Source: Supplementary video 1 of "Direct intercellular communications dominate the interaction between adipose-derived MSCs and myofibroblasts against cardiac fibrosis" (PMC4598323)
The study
The authors culture mesenchymal stem cells (MSCs) from human adipose tissue with myofibroblasts (mFBs) derived from rat cardiac fibroblasts, as an in vitro model of cell therapy for cardiac fibrosis. They compare direct co-culture with conditioned medium and with co-culture across a gap.

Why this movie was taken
To watch the two cell types live in the same dish. Before imaging, MSCs were labelled with red CellTracker and mFBs with green CellTracker; these dyes only identify the cell population. Colour is overlaid on a greyscale transmitted-light image from an inverted fluorescence microscope. Single panel. Pictures were taken every 35 min; the printed clock runs from 246 to 1366 min in the usable frames. White arrows were added by the authors. A scale bar is drawn without a number; the related figure gives 50 µm, so its length here is unsure.

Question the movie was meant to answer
How do MSCs and mFBs behave in relation to each other over time when cultured together?

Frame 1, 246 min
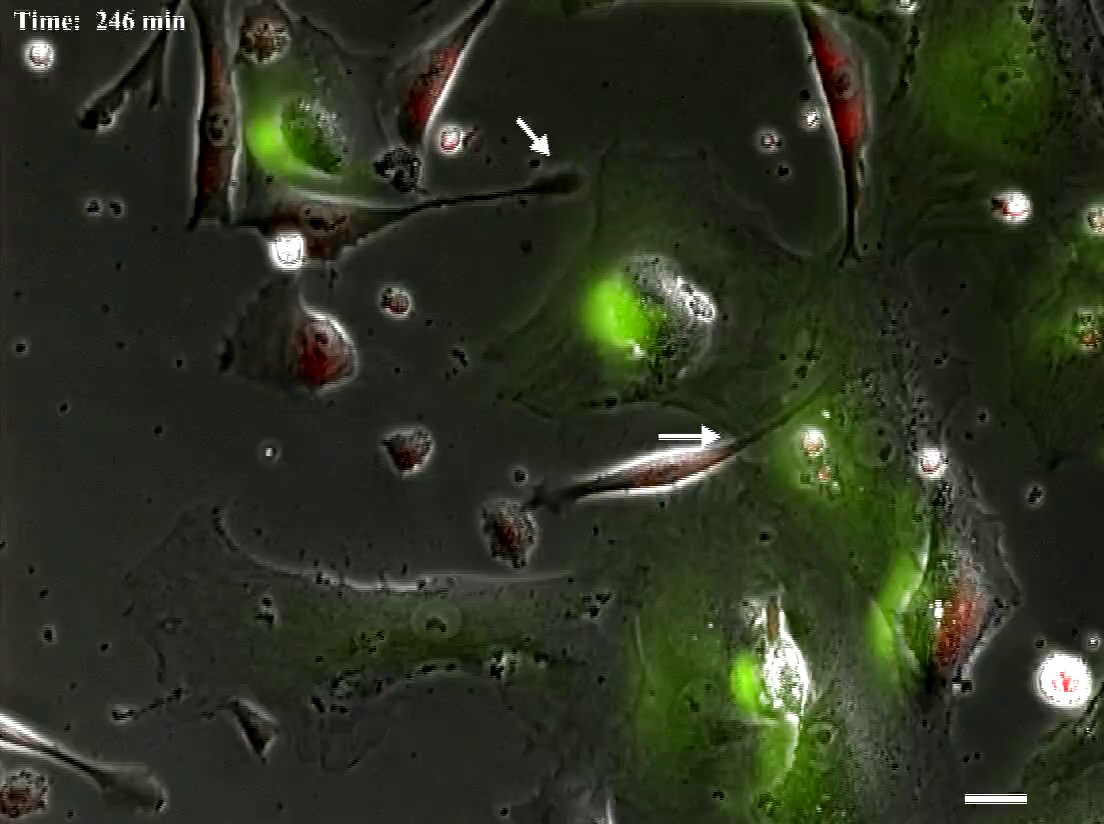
This dish pairs two cell types that would meet if stem cells were delivered to a scarred heart. Myofibroblasts (mFBs) are activated fibroblasts that, in fibrotic tissue, use actin stress fibres and strong adhesions to contract and stiffen the matrix they deposit. Mesenchymal stem cells (MSCs) are motile stromal cells, known from other work to restrain fibrosis through secreted factors and possibly through direct contact. Filming them together tests whether MSCs approach mFBs, touch them and stay, or act mainly from a distance.

By 246 min both populations are attached but far from confluent. The mFBs, identified by their tracker, are very broad and flat, with dye strongest in the thick region near the nucleus and faint striations, probably stress fibres, in their thin lamellae. Most MSCs are slimmer: many are spindles, while one has a fan-shaped lamella, suggesting a crawling cell. Small rounded bodies are probably poorly spread or dying cells and debris.

Contact may already be beginning. At the arrows, one MSC sends a long, knob-ended process to the margin of the central mFB, and a spindle MSC extends its tapered tip onto or beneath mFB lamellae. One frame cannot show whether these processes are advancing or retracting, or whether true junctions exist.

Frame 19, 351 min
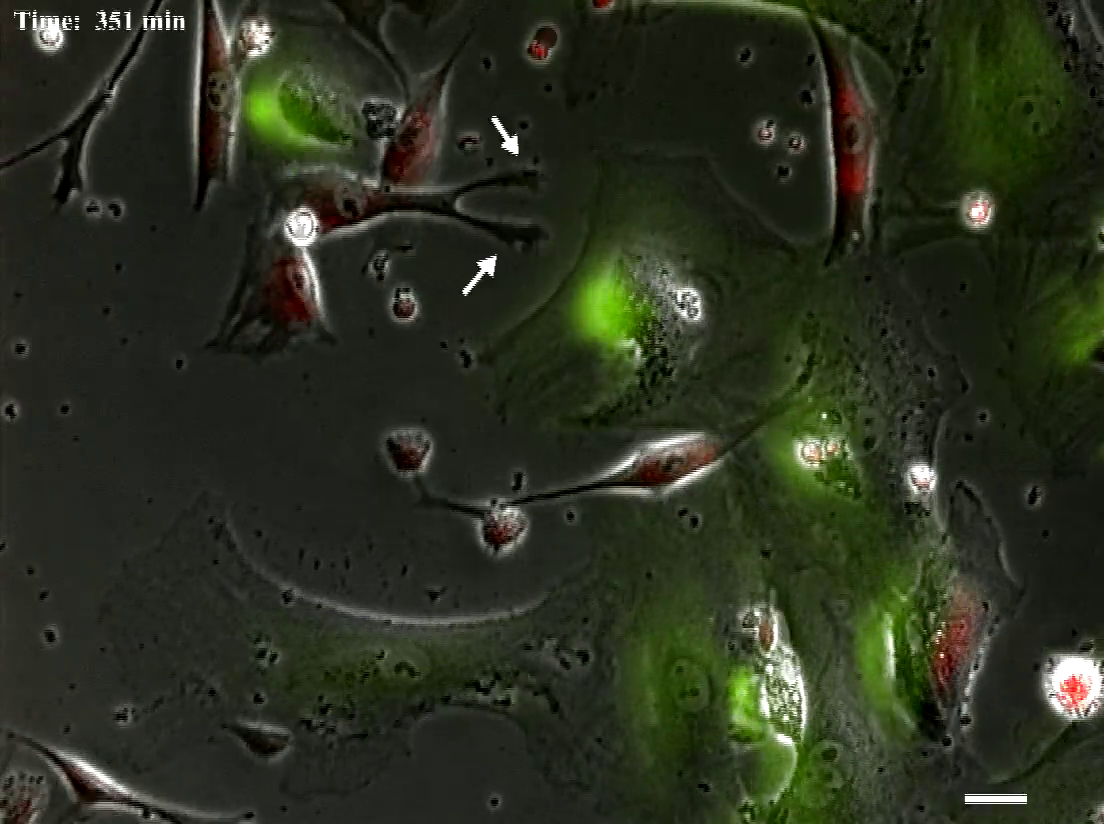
The MSCs are probing the mFBs rather than settling on them. The arrowed MSC's process reached the central mFB's margin, where its tip became compact and bright by 281 min, probably ruffling or partly lifting. By 316 min it had thinned and kinked but still reached the edge, and by 351 min it had become two branches, both stopping just short of it. This suggests brief, weak adhesion, then retraction and renewed actin-driven protrusion in two directions. Contact repulsion or random exploration would also fit, and a chemical cue from the mFB is not shown.

The spindle MSC keeps its tip over the mFB lamellae while its opposite process lengthens past a small rounded body, so this contact looks more stable. MSCs also meet each other: the fan-shaped cell has moved up against the branching MSC.

The mFBs barely travel, but the lower one's free edge has bowed further inward, consistent with contractile tension between anchored corners.

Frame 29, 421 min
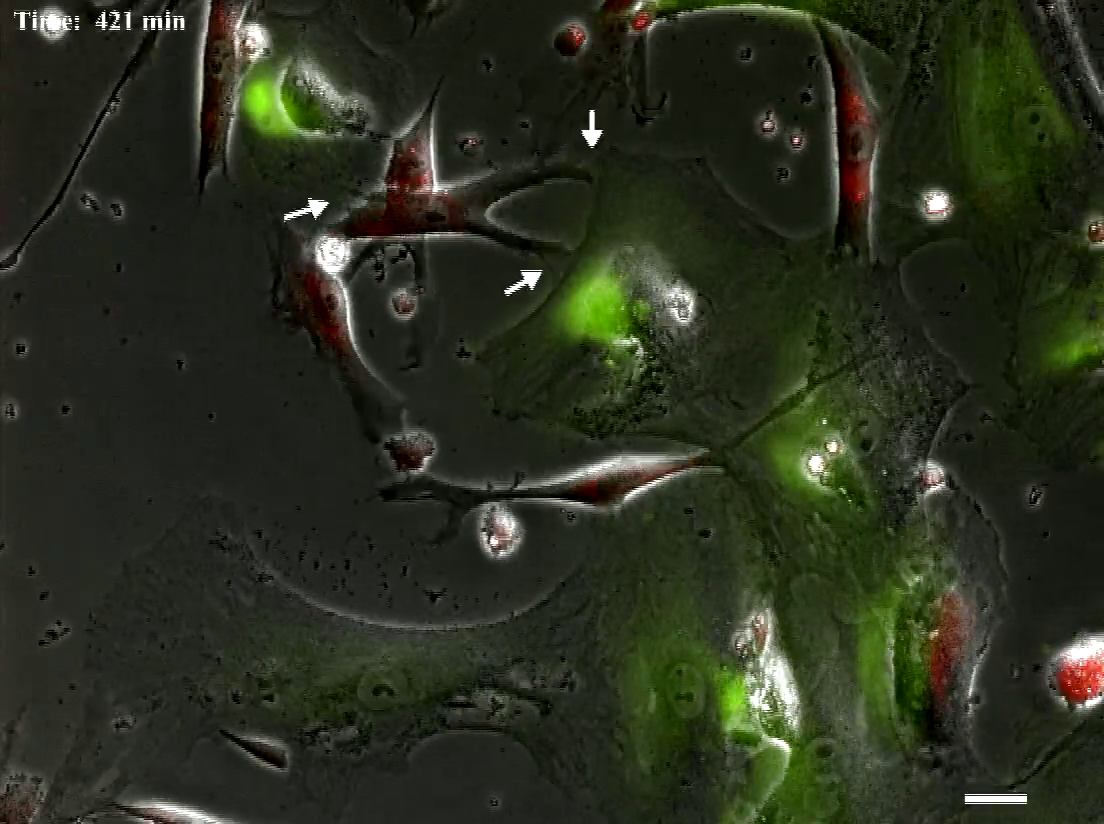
The branching MSC has renewed contact with the central mFB, so its earlier withdrawal was not lasting avoidance. Its lower branch reached the margin by 386 min, while the upper one spread a broader tip nearby; by 421 min both meet the edge. The mFB's margin hardly moved, so the MSC did most of the reaching, probably through actin-driven protrusion and new substrate adhesions. At its rear, this MSC also lies against a second mFB's lamella, possibly bridging the two. Lasting contact repulsion is now less likely, but repeated random probing could still explain the return.

The spindle MSC's body has shifted away from the mFBs, yet its thin process has lengthened farther across their lamellae. This suggests a firmly held tip, with some forward extension, while the opposite end branches. Meanwhile, the fan-shaped MSC has repolarised into an elongated form, extending toward that end. Touch alone does not show gap junctions or exchange of material.

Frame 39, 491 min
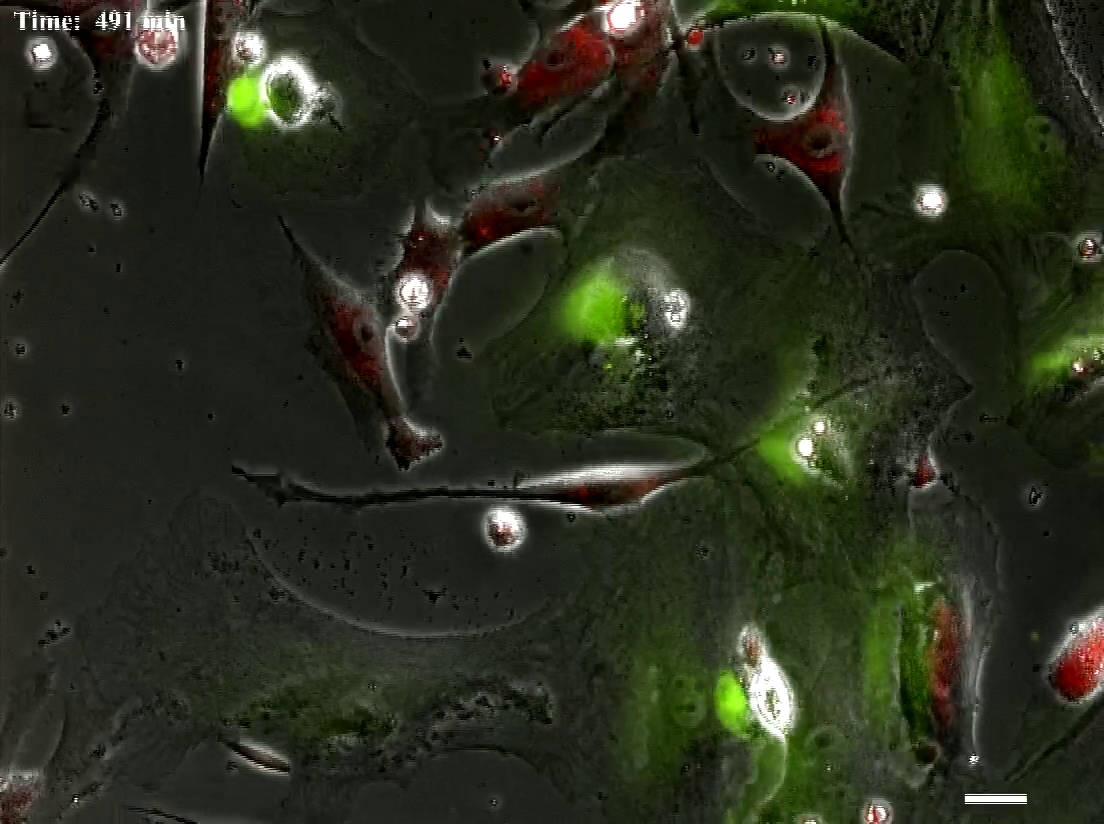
The arrowed MSC has turned its contact with the central mFB into whole-body movement. Its two branches shortened while their tips stayed at the mFB's margin; its nucleus moved toward that margin, mostly by 456 min, and by 491 min the gap between the branches had closed and the cell body abutted the mFB. The margin hardly yielded, so the MSC probably used firm front adhesions and actomyosin contraction to haul itself forward while releasing its rear. This strengthens the case for adhesive contact over mere probing, but does not show chemical attraction or junctions.

Both branches belong to this one cell. A second MSC, separate from it since 246 min, has crawled across its rear and now stays behind, touching it. The hauling cell's rear has left the upper-left mFB's lamella, so any bridge between two mFBs was brief.

The spindle MSC keeps its hold on the mFB lamellae while its opposite end resolves from branches into one longer process, suggesting balanced tension at both ends. Elsewhere, another MSC spreads a lamella and becomes triangular, its lower tip on mFB lamellae.

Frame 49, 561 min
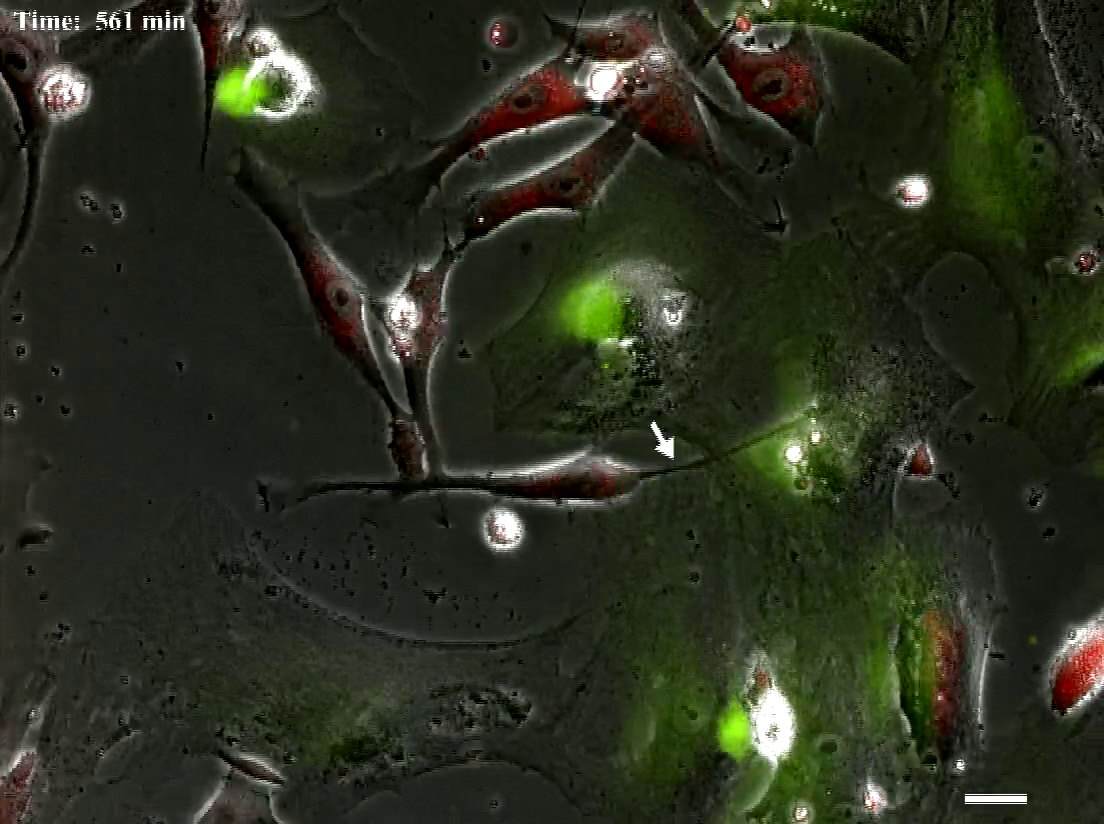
The MSCs are exchanging contacts, not simply accumulating on the mFBs. The spindle MSC's body backs away from the mFB margin, leaving only a thin process crossing their lamellae at the arrow. Between 526 and 561 min that process shortens from its far end, so my "firmly held tip" was too strong: the tip probably slips or releases adhesions while the shaft stays attached. Its opposite end retracts by 526 min, then regrows, suggesting shifting traction between two ends.

The MSC that hauled itself to the central mFB extends along the mFB's edge and reaches the MSC cluster beyond. Its former companion sends a process down to the spindle MSC, making a loose MSC chain around the mFB. The triangular MSC withdraws its tip from mFB lamellae, while a neighbour sends a new process over them.

The mFBs stay spread and nearly stationary, so MSC motility drives this turnover. Crowding or random exploration could explain the pattern; selective attraction remains unproven.

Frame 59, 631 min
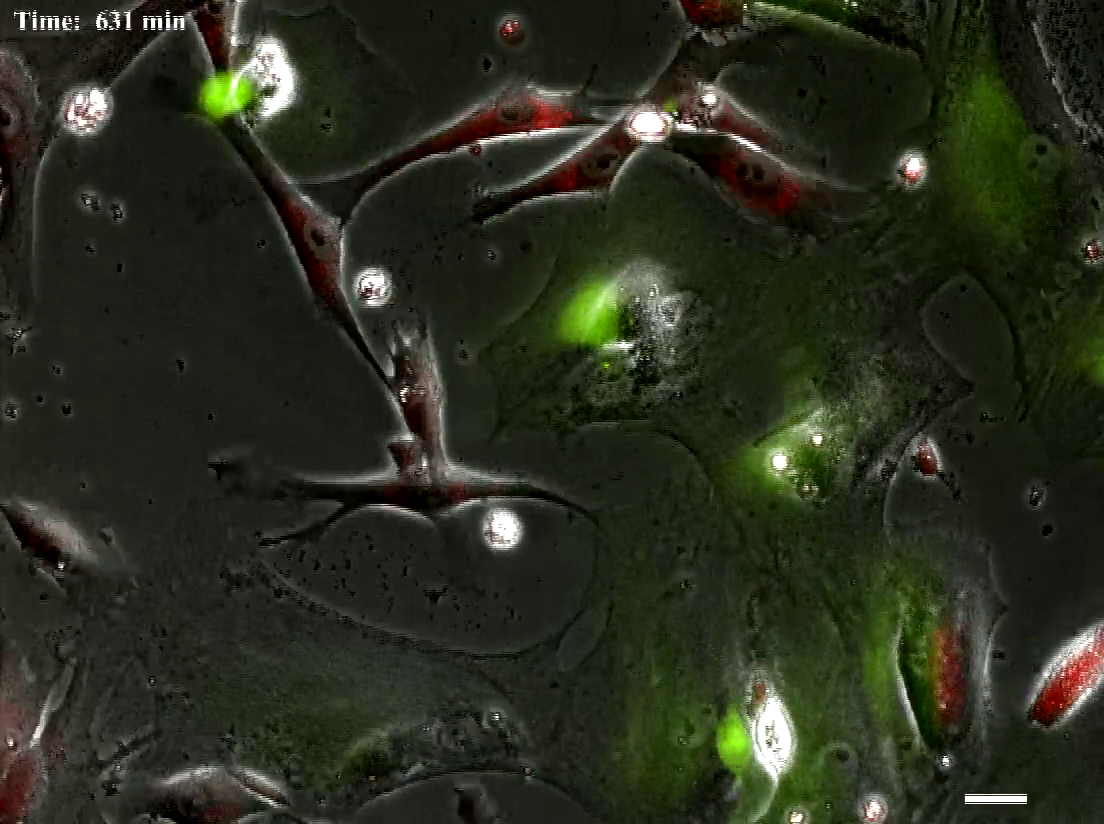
The spindle MSC gives up its long contact and apparently leaves part of itself behind. By 596 min the shaft has vanished between the cell's blunt end and the mFBs, but a thin segment remains across the lamellae between the two arrows, in line with the old process; a short line persists there at 631 min. Probably the rear contracted against firm distal adhesions until the shaft snapped, which would make my "tip slips" reading at 561 min incomplete. A tether too thin to see could remain, and no tracker signal shows the mFB taking up MSC material.

The MSC body then travels quickly away by 631 min, toward its branching end, while a new or residual thin process still reaches the mFB margin.

The MSC chain breaks too: its upright member shortens with a frayed end, while an upper MSC extends to a different MSC neighbour. Another MSC's body advances along its earlier process onto the central mFB's lamella. MSCs thus keep trading contacts while mFBs stay put.

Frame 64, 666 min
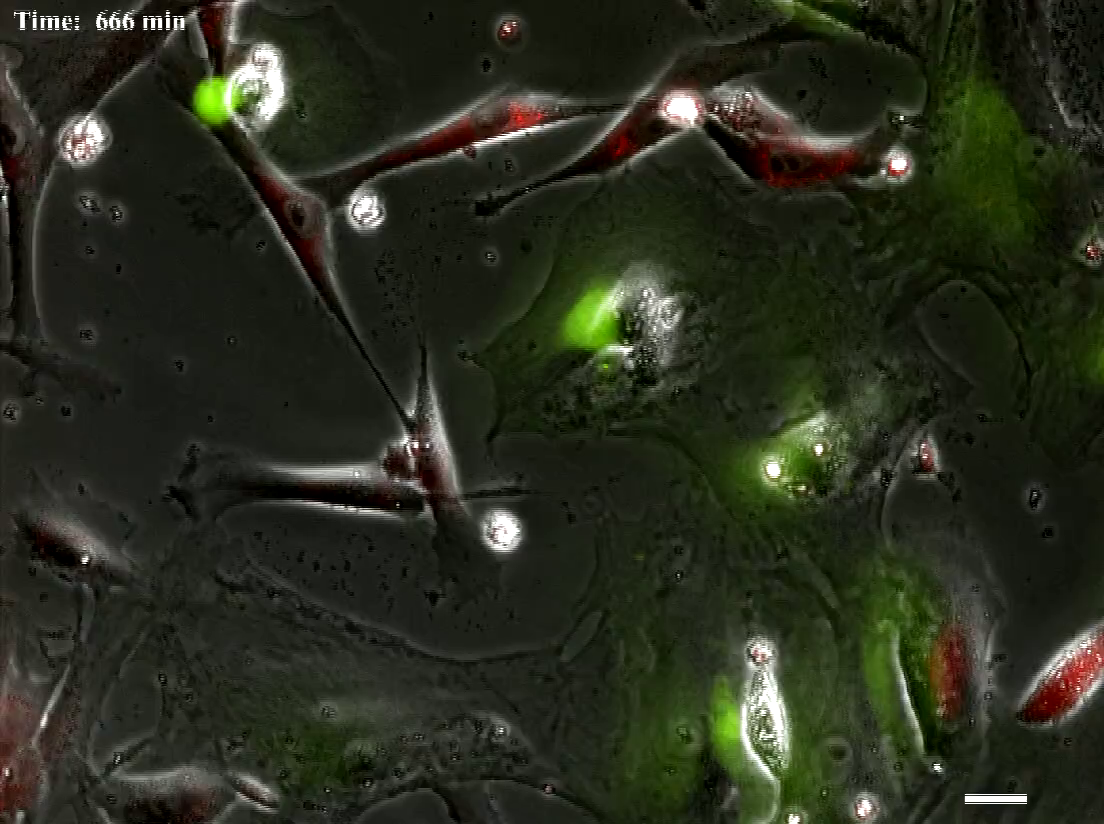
The spindle MSC now gives up its remaining hold on the mFBs: the thin process that still met their margin at 631 min has shrunk to a short trailing stub, while its body moves on behind a broad, branched front. The two-ended cell now behaves like a polarised migrating one, probably with adhesions released at the rear and actin-driven protrusion concentrated at the front.

The upright MSC also reverses. Its frayed upper end becomes a slender tail, its body moves down, and a thin lamella spreads across the spindle MSC into the gap bordered by the lower mFB. The shortening I noted at 631 min was therefore probably rear retraction before this move, not simple withdrawal. It keeps its MSC neighbour's tip, so the chain is only partly broken.

Above the central mFB, one MSC draws its body away along its edge, its tail thinning; another extends toward the mFB farther along. The mFBs barely move, so contact loss does not mean avoidance: MSCs leave one contact and approach others.

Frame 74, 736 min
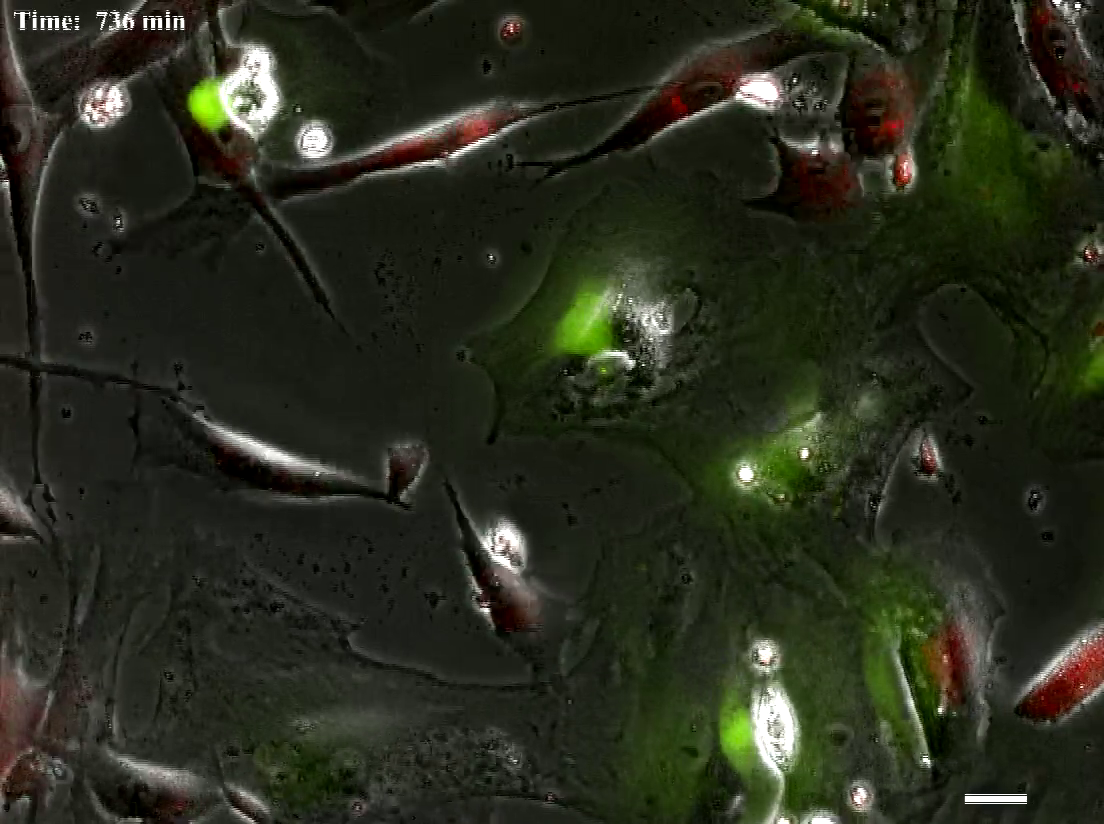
The MSC chain comes apart, but one member exchanges that contact for an mFB. The upright MSC carries out the move its lamella foreshadowed: by 701 min a thin front process reaches the lower mFB's free edge, and by 736 min the cell body has followed, leaving a tapered tail behind. Its MSC neighbour loses the tip contact by 701 min and moves its nucleus the opposite way, probably as adhesions release and each rear retracts. Repulsion between the MSCs could also explain their separation.

The spindle MSC, now without an mFB contact, meets at its front a long thin process that runs out from the far edge of the view, probably another MSC's. Its tail ends at a small dye-bearing body that has lain in this place since 246 min, so this is probably an old rounded cell or cell remnant that the tail touches, not a piece the spindle shed.

Near the upper mFB, two MSCs that lay side by side at 631 min and overlapped at 666 min part again into two bodies. No division is needed to explain them. The mFBs stay anchored, so MSC migration still drives the exchange.

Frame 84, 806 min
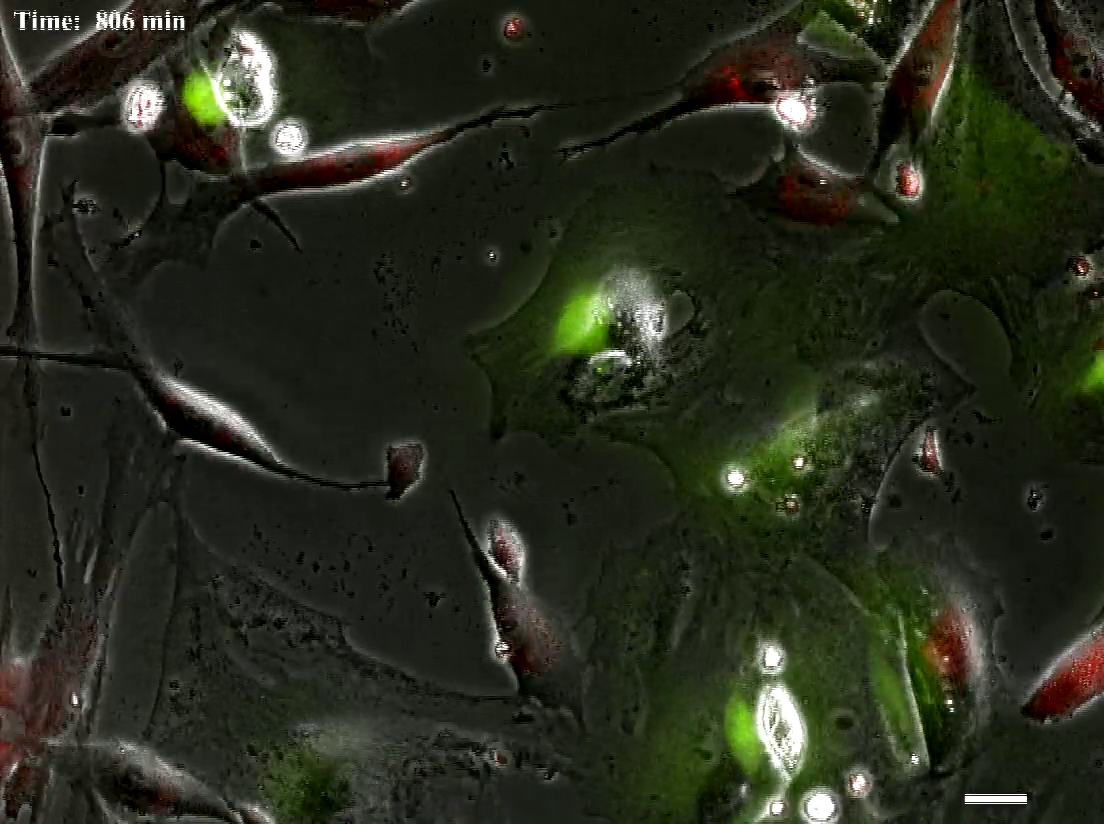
The spindle MSC turns its front while its rear remains held. Its broad front narrows by 771 min, and by 806 min a new process runs toward the MSCs beside the upper-left mFB. Its tail is drawn thin but still ends at the small stationary dye-bearing body. The tail may adhere to that body or only to the substrate beside it, probably through adhesions not yet released.

The MSC beside the upper-left mFB withdraws its long process from open substrate, mostly by 771 min, and its body stays close to the mFB. The lamella spreading on its far side now looks continuous with the elongated MSC neighbour, which moves closer as its link to the next MSC thins. That neighbour is probably crawling beneath the first cell.

Near the upper mFB, the two parted MSC bodies separate further, one becoming a spindle and the other spreading along the mFB margin.

The upright MSC stays against the lower mFB, its front spread over the edge and its tail still pinned. The lower-left mFB's outer flank draws in, and bare substrate opens between it and a large MSC. The upright MSC's mFB contact persists while MSC contacts reshuffle, though 70 min cannot show preference.

